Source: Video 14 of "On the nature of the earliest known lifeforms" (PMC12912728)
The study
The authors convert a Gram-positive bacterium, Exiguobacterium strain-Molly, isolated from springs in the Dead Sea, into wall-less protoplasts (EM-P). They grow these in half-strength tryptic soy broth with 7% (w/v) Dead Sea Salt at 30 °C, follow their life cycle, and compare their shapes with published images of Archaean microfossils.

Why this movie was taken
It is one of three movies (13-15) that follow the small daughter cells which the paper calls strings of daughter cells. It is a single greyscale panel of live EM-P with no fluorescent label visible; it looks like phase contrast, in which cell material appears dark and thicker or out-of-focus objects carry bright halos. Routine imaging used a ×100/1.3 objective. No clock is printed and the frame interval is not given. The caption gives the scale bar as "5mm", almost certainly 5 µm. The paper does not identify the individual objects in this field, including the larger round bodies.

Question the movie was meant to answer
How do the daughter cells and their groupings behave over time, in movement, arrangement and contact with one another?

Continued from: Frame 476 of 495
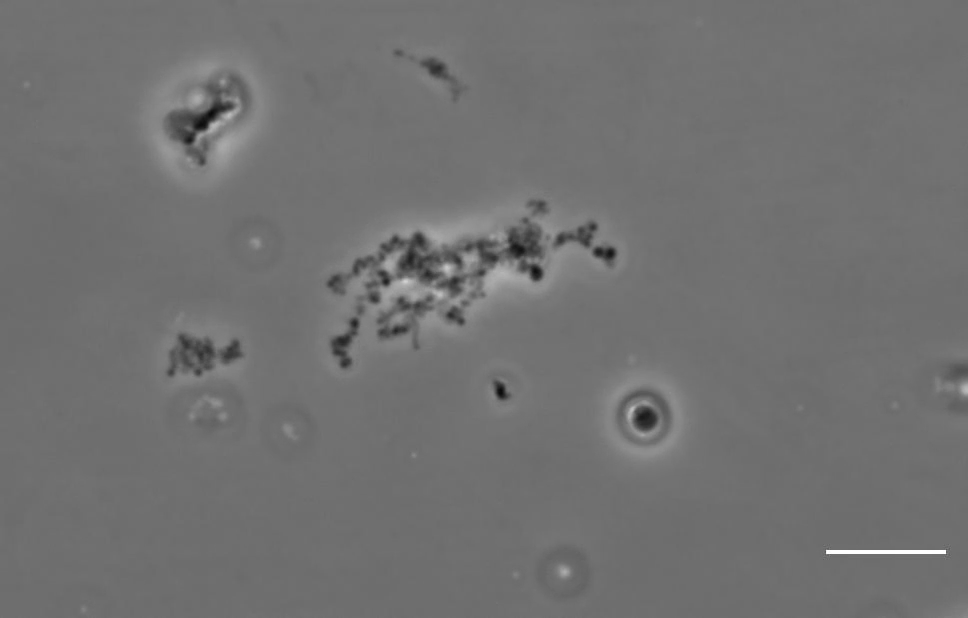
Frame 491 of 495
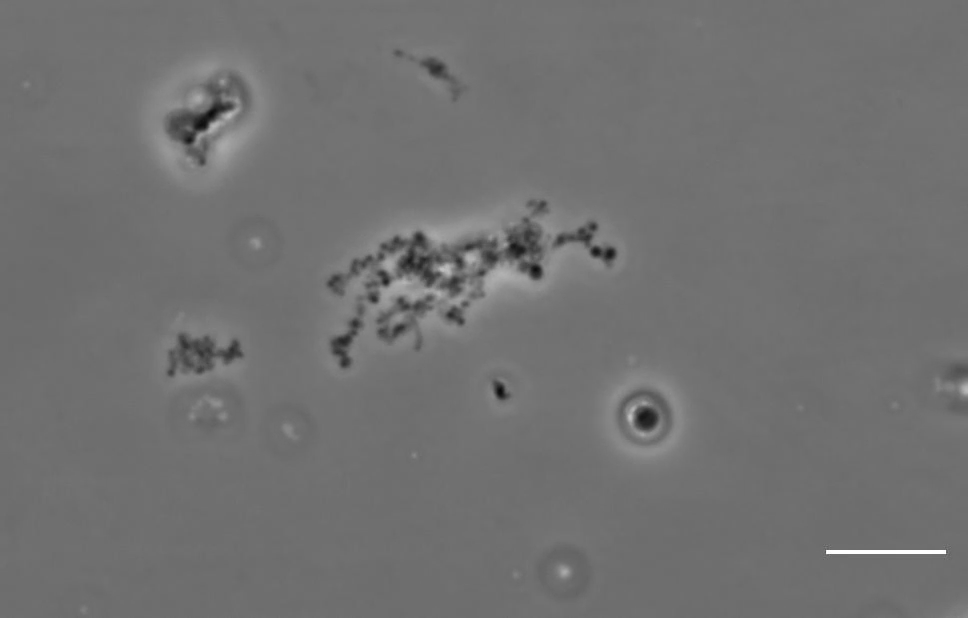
The daughters flex only slightly over this short interval, and their groups reach almost the end of the movie with no visible fusion or release. The daughter that folded against the smaller cluster remains tucked at its edge. The far-tip beads, which had drawn together until they nearly touched, part a little early to about 0.6 µm and stay level as two distinct bodies. One more close approach that ends in separation again fits soft pivoting rather than merging. The fainter element stays visible beneath them after they part, so its appearance does not depend strictly on close pairing, though it could still be a linked third body. The thin process bows one way and then relaxes into a gentle curve from its fixed base, as a thermally bent filament would.

The round body only dithers, with no net shift beyond about 0.1 µm, so no steady flow is visibly carrying it now. Its crescent thickens again while its core keeps the same width, another reversal that favours rotation or refocusing over growth, division or release of contents.

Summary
These wall-less Exiguobacterium daughters behave as soft, linked groups: thin membrane bridges or adhesion probably hold neighbours together while thermal motion bends the joints. From frame 1 to 491 (99 distinct images, each held for five frames; no clock), the branching network keeps its outline and most beads keep their neighbours. Attachment to the glass may also help hold them still. At the network's far tip the outer bead stays fixed while the inner one swings around it, partly in depth. The two draw close near frames 131, 176, 261, 306, 341 and 471 and part each time, so closeness does not mean fusion. A thin process swings and bends both ways from a fixed base throughout. One lasting change is seen: a daughter hanging from the smaller cluster on a thin stalk folds in at 366 and mostly stays tucked against its edge, about 0.3 µm nearer.

The round body is free. It moves about 3.5 µm away from the stationary fragment, with pauses and reversals. Its outward bias is too consistent for Brownian motion alone, so weak, uneven flow probably adds; in companion movies 13 and 15, free bodies stream along shared directions. Its changing ring and crescent probably reflect rotation or height.

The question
The movie answers the question partly. Movement is clear: daughters jiggle and pivot locally, with no sign of swimming, while the unlinked round body wanders (1, 126, 231, 346, 491). Arrangement is mostly stable: groups persist and no daughter visibly detaches or changes group, so the fragmentation this series was meant to show does not occur here; only the stalked daughter folds against its own group (361 to 386). Contact is less clear. The far-tip beads stay distinct, and the stalk is the best direct sign of a physical link. The gap behind the far-tip pair widens and narrows (321, 346, 411) through the inner bead's swing, without moving the chain, so it does not show a link to that chain. Phase contrast cannot show whether links are shared membrane or adhesion. In earlier work, strings of these daughters are joined by membrane tethers [PMC10963365], and in Listeria L-forms flexible membrane strands carry cytoplasm between cells [PMC5123018]. Without a frame interval, rates and longer-term separation remain unknown.

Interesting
1. Dark spots about 0.3 µm across move inside the rounded lobe of the irregular body, whose outline holds (91, 136, 231, 366, 461). They could be daughters within a vesicle, as described for these protoplasts [PMC10963365], or granules. I am confident that they move and appear confined, but unsure what they are. Membrane and DNA dyes with z-stacks would separate these.

2. The stalked daughter swings for most of the movie and then folds against its cluster. It may have adhered or only tipped in depth. Confidence is high for the change and low for new adhesion. Z-stacks, longer timed imaging and a gentle flow pulse would test this.

3. The thin process bends along its length and reverses its curve (166, 301, 411, 476), which suits a soft membrane tube or a very fine string. I am fairly confident it is flexible and anchored, but unsure what it is. A membrane dye with super-resolution imaging would identify it; timed fluctuation analysis would give its stiffness.

4. The far-tip beads resist fusion through repeated close approaches, although whether their membranes touch is unclear. Surface charge or polymers might keep them apart. Confidence is moderate that they stay separate and low on the cause. Mixing two differently labelled populations at varied salt, plus photobleaching single beads, would test for fusion and shared cytoplasm.

